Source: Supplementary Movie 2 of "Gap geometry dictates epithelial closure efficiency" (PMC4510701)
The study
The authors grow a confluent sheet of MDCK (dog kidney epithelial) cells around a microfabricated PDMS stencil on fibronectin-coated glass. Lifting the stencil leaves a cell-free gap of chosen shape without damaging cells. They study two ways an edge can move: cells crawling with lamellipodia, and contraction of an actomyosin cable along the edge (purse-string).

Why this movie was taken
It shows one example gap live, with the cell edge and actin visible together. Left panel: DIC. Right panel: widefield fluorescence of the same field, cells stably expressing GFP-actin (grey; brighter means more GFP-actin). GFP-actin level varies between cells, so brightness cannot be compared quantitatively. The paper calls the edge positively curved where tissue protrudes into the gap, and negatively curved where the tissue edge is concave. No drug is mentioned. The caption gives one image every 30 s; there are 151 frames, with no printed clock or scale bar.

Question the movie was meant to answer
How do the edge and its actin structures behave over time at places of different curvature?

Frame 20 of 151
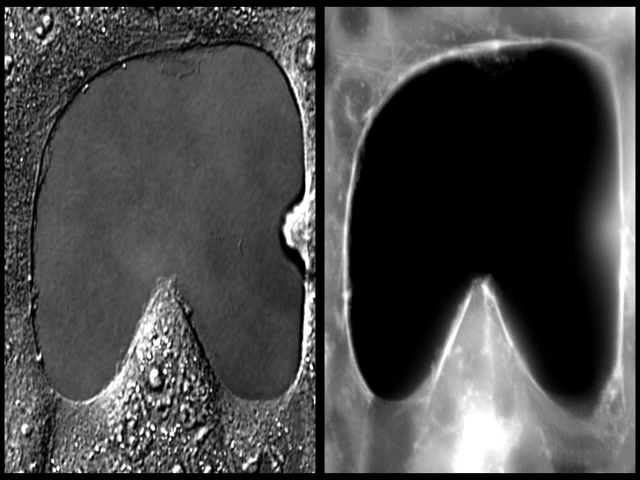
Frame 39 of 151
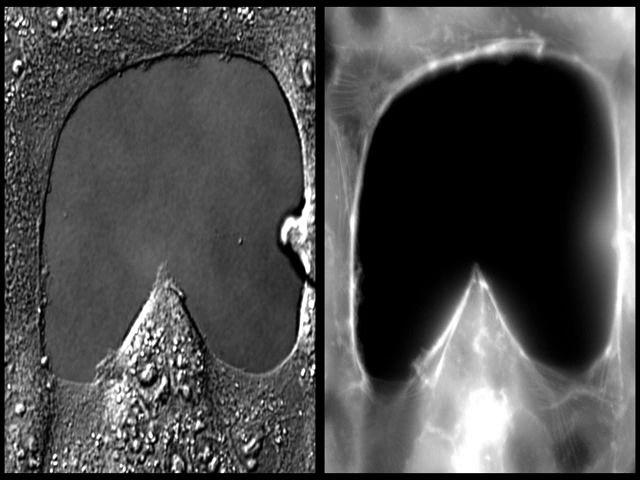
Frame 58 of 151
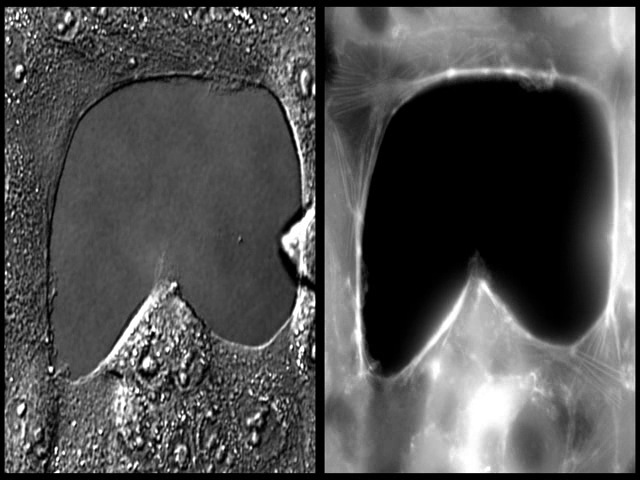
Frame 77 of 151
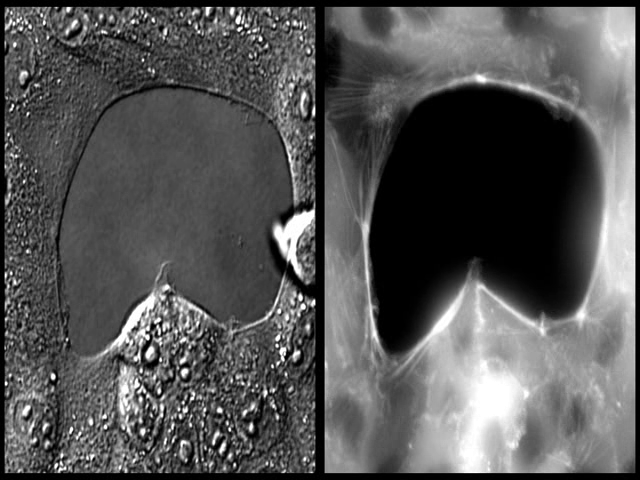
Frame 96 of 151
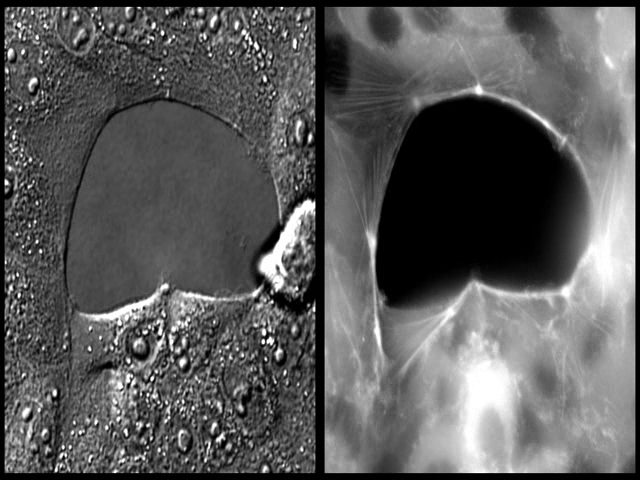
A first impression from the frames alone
The edge peels off its own actin cable from the base toward the tip, then a new cable forms at the new margin. Seen: a ruffle near the base of the left flank (frames 26-43) is followed by two diverging strands, one at the new edge and one left inside the cell that ends on a bright spot. It happens again on a larger scale. From about frame 73 a weakly labelled margin separates from the flank bundle near the side wall. The separation point moves up the flank past a bright thickening (frames 86-96) and reaches the tip by about frame 114. The old bundle fades and splays in place, and a distinct line appears on the new margin by frames 121-133. Known: a purse-string is usually pictured as one cable that shortens and travels with the edge. Inference: here the cable seems to be abandoned and rebuilt. The bright thickening may be the last point holding edge and bundle together, so closure could proceed by repeated detach-and-rebuild cycles. Widefield cannot exclude sliding or splitting of one bundle.

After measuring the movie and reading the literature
Tissue edge crawls ahead of its cable
On one side of a tongue of kidney cells in one closing gap, the tissue edge moved ahead of a bright actin cable that stood still for about ten minutes, and a sharp line of actin appeared at the new edge after the edge had slowed.

What cannot be settled comes first. No actin was marked, no cell border was labelled, and neither adhesions nor myosin were imaged in this cell. Whether the old cable is anchored, whether one cell or two are involved, and whether old actin builds the new cable are therefore untested.

What is seen is clear on one flank. Until about frame 72 the bright ridge and the margin travel together. Then the margin speeds up from about 0.5 to 2.4 px/frame at x=400 while the ridge stays at y=368-374 until frame 96, and a distance of about 8 px becomes 65. The split climbs from bay to tip at all four columns read, about frames 75, 81, 85 and 91. DIC shows the same advance. The first reader's observation is confirmed, for 1 of 2 flanks; the right flank frays but keeps its edge cable.

The reading 'abandoned, then rebuilt' is only partly supported. The bundle frays. One part lags; another moves forward behind the margin, from y=331 at frame 88 to 291 at frame 116 (x=415), and in the kymograph it appears to meet the margin near frame 118, when the margin has slowed. Margin contrast then rises from 15 to 38. Against a neat relay, the last step is not resolved by peak tracking, contrast at x=430 rises before contact, x=400 shows no steady rise, and the lagging ridge itself shifts tipward after frame 100 rather than simply fading. So splitting with catch-up is favoured, but new assembly remains open.

The sequence did not recur in full in 3 other movies. Movie 4 shows its first half: a paxillin line stays on the flank while the edge leaves in base-to-tip order. There, a neighbour zippering along the flank could explain it, and this is also the chief rival here. In the laser-cut gap the cable mostly stays at the edge.

The authors plotted part of the event from this same movie: the Kn1 kymograph of Fig. 2g shows a bright line halting and a dim edge passing it. Their text calls bay cables uninterrupted. The nearest other paper opened, on cell extrusion, reports lamellipodia with discontinuous cables that later form a purse-string. What remains new is the order of separation and the following strand, in one event. I rate this a new case of known lamella and cable remodelling. Bleach marks on the flank bundle, with a membrane label, would decide it.

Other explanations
1. Zippering (about 25%): a bay or side-wall cell closes against the flank, and the old free-edge cable becomes a cell-cell border. For: near the base the old line borders darker tissue; movie 4 looks like a front climbing from the bay. Against: strands fan continuously from the thickening into the lamella and no DIC border is seen. Not excluded.
2. Abandonment plus new assembly, as the first reader inferred (about 20%). For: most of the old ridge stays behind; the strand's last step to the margin is not tracked; contrast at x=430 rises before contact. Against: a moving strand heads for the margin at the right time; the first inner strand seems to climb.
3. A separate margin cable lying under the bundle throughout (about 4%). Against: one dominant ridge at x=415 before frame 76, two at frame 80. Widefield cannot exclude it.
4. Artefact of focus, bleaching or display (about 1%). Against: DIC edge agrees; ordered splitting.
5. Stencil-edge fibronectin line (Suppl. Fig. 1): not the cause of the main-movie ridge, which halts some 60 px from the first outline at x=400. It could help hold the paxillin lines of movie 4, which lie near the original outline.

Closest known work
PMC4510701 (opened; source, nearest): plots part of the event (Fig. 2g Kn1), describes discontinuous cables behind lamellipodia at the tip, and cites discontinuous cables tied to focal adhesions (its ref. 29, which my searches did not find).
PMC7810754 (opened at keyword passages; apoptotic extrusion): lamellipodia coexist with discontinuous cables, and early basal protrusion orients the purse-string. Same: the two structures reorganise in turn. Different: extrusion, and no edge seen leaving its cable from base to tip.
PMC3396643, PMC12527913, PMC4309897: search openings only, not opened.
LEFT AS NEW: the base-to-tip order of separation along a flank, and the forward-moving strand behind the margin, in one event. Nothing found in these searches describes it; the search was of openly licensed abstracts only.

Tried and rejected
Rejected: splicing or display artefact; stencil imprint as the cause of the main-movie ridge. Not rejected, only made less likely: pure abandon-and-rebuild, and zippering. Not used: fluorescence-edge distances at x=430-445, biased outward by glare; automatic paxillin maxima as a track (they jump); DIC/fluorescence overlay for cell identity (shift varies -15 to -21 and -7 to -12 px).

